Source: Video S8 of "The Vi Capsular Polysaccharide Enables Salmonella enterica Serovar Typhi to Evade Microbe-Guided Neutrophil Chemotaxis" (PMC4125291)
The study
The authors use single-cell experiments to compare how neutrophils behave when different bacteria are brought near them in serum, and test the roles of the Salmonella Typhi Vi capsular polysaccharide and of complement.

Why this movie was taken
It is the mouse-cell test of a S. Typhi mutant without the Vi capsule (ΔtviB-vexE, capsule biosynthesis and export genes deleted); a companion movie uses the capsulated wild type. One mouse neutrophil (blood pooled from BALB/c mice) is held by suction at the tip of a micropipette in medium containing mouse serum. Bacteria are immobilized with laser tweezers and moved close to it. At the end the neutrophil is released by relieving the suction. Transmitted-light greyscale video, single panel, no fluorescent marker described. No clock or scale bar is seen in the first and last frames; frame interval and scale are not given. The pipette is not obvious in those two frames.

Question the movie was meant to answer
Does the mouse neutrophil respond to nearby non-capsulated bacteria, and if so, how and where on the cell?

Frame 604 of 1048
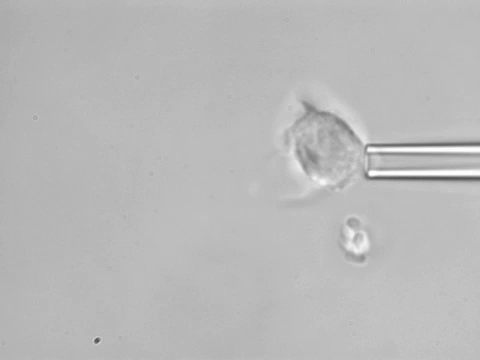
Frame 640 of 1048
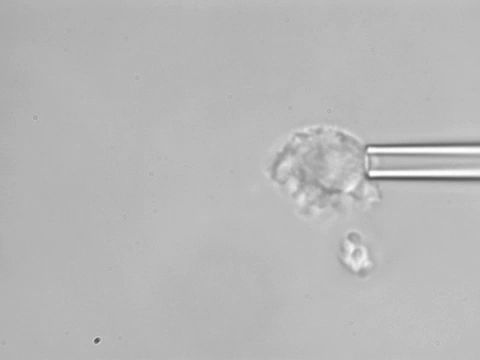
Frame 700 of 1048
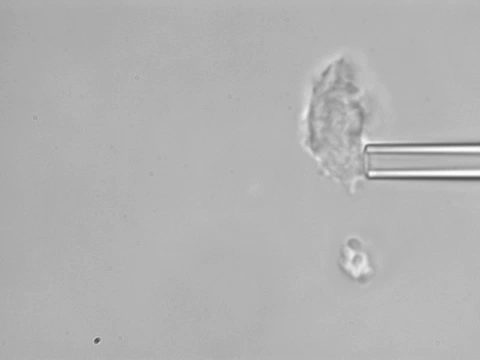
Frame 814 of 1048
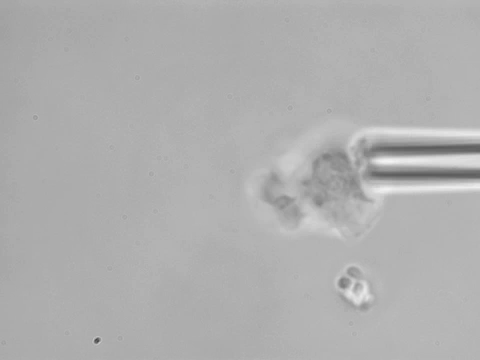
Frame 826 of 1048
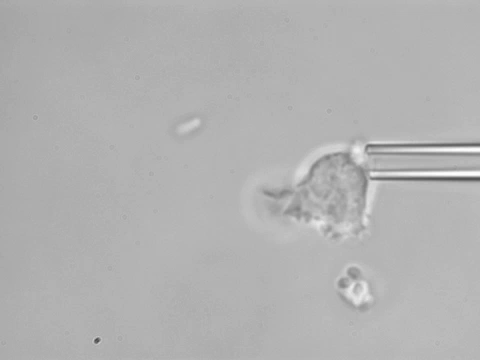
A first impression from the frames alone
The cell builds a facing front, then polarises almost directly away from an unmoved cluster. Seen: at 640-659 lamellae face the cluster. By 689-700 the granular body streams into a ragged front pointing the opposite way, with only a small tuft near the bacteria, although the cluster keeps its place. By 748-778 the cell faces the cluster again. Simple gradient following does not predict a full reversal under a nearly fixed source, and later recall argues against lasting desensitisation. Inference: local inhibition or depletion at an old front, a gradient tilted by a change in cell height, a hidden second source, or a brief repulsive state (reverse migration) could each cause it.

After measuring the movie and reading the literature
Neutrophil front swings away from bacteria, then returns
In one recorded mouse neutrophil held beside an almost fixed clump of bacteria, the front swung directly away for roughly a minute and then back, but the operator had just moved the clump slightly farther off and changed the relative focus, so the cause is untested.

The key tests cannot be run: there is no bacteria-free recording of this cell, and neither height nor distance was held constant for long. What follows is one cell in one movie, and its cause is untested.

The swing itself is real. A pipette-held mouse neutrophil, with a small cluster of non-capsulated S. Typhi below it, sends its granular body into a ragged front pointing up. The farthest lobe is 178 degrees from the cluster at frame 697 and 26 degrees at 769. The brightness step at 701 is not a cut, since the outline runs through it. Paper times imply about 1.5 s per frame, so the away front lasted about a minute.

Two parts of the description fail. The earlier facing front was never alone: at 645-657 lamellae lie below and left while another pseudopod grows upper left. And the set-up changed: the cluster stepped 15 pixels off by 621 and 6 more at 661-665, and at 665-671 pipette and cell lost focus while the trapped cluster stayed sharp. The lower lamella was lost across that interval. The upper lobe predates it, however, and recall begins while the cluster is fixed (711-757).

There were two sustained away episodes, 263-305 and 677-715. Both followed a retreat of the cluster and a blur event, which counts against free wandering and for handling. Blur events overall gave only P about 0.08. For wandering: in 6 of 9 tracked segments the lobe pointed away more often than toward, and no locking to the cluster side was detected, though that test is weak and vertical only. Against it: the cell faced the cluster strongly at 760-890, and the S7 cell beside capsulated bacteria wandered far less (lobe sd 20.7 against 47.3 pixels).

None of five other movies gives a clear repeat. Away fronts in S6 and S12 follow relocation of the bacteria, S11 is ambiguous in sampled frames, and S7 and S9 have no comparable front.

The paper does not report the swing. Fig S3B, the only figure of this experiment, shows four moments facing the bacteria.

I favour pseudopod competition in an active cell, its outcome probably influenced by handling (55%); handling alone is the main rival (20%). Front-local inhibition is demonstrated in HL-60 cells, but nothing here measures it. Repulsion is unlikely, because the same cluster recalls the front. What remains new is a single confounded instance in a primary mouse cell. The useful test is fixed height and distance, with and without bacteria.

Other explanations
(a) Change of height/distance alone tilted or weakened the gradient, about 20%. For: 2 of 2 sustained episodes follow a retreat plus blur; the lower lamella is lost across 665-673; mean absolute lobe change after 10 blur events 50.6 px against 36.6 +/- 9.1 at random times, P about 0.08, not significant. Against: the upper lobe was already present at 645-657 and kept growing about 30 frames after focus returned. That true relative height changed, rather than focus only, is inferred from the trapped cluster staying sharp.
(b) Local inhibition at the old front as sole cause, about 12%. For: PMC10553818 reports a 90 s Rac recovery half-time in latrunculin-treated HL-60 cells, similar in order to the inferred 80 s here. Against: no reporter, and the old front dissolves across an intervention. It could also act within the main reading.
(c) Hidden second source, about 8%. For: stray bacteria at other times (330, 826). Against: none seen near the cell at 640-720, but the crops do not cover the whole field or other planes.
(d) Repulsion or reverse migration, about 3%. Against: recall toward the same cluster began before it was moved.
(e) Rotation, splice or segmentation artefact, about 2%. Against: a new front grows from the other flank, with continuous contour.

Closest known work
Nearest: PMC10553818 (opened, passages). HL-60 cells with optogenetic PI3K: local negative feedback on Rac destabilises fronts; 48% of cells showed some reversal in +/-45 deg two-spot competition, 8% in +/-90 deg. Same: front switching under continuing input. Differs: two artificial inputs, migrating cell line; and its low +/-90 deg rate shows antipodal-type switching is uncommon there. Left as new: one instance of a full antipodal swing and recall in a primary mouse neutrophil beside one bacterial cluster, confounded by handling.
PMC3897492 (opened, passages): neutrophils oscillate between opposing IL-8/LTB4 gradients; more crossings than in single-gradient or uniform controls, so it does not predict oscillation beside one source.
PMC4466529 (opened, passages): same pipette-held design, human cells and Coccidioides; pseudopods point at the target and the old one retracts in 1-2 min when the target is moved. Away fronts under a fixed target not reported in passages read.
PMC5445147 (opened, passages): complement attractant cloud around small targets is short range; no reversal in passages read.
Abstract only: PMC8595366, PMC3096608 and PMC12088397.

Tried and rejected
Splice at 701: brightness step only. Locking of front to cluster side: not detected, low power. Blur events and direction change: P about 0.08 with one arbitrary sharpness threshold, not claimed. S7 control with the same segmentation: less wandering and shorter reach (78 against 97 px), which counts against attractant-independent wandering; one cell each, and some S8 masks are faulty (centroid outlier -111 px). S6 178-188: carry-over after the bacteria were moved, then retracted and replaced by a facing front. S12 frame 105: away-pointing after relocation, lag not traced. Reversal rate without bacteria: no recording, not testable.

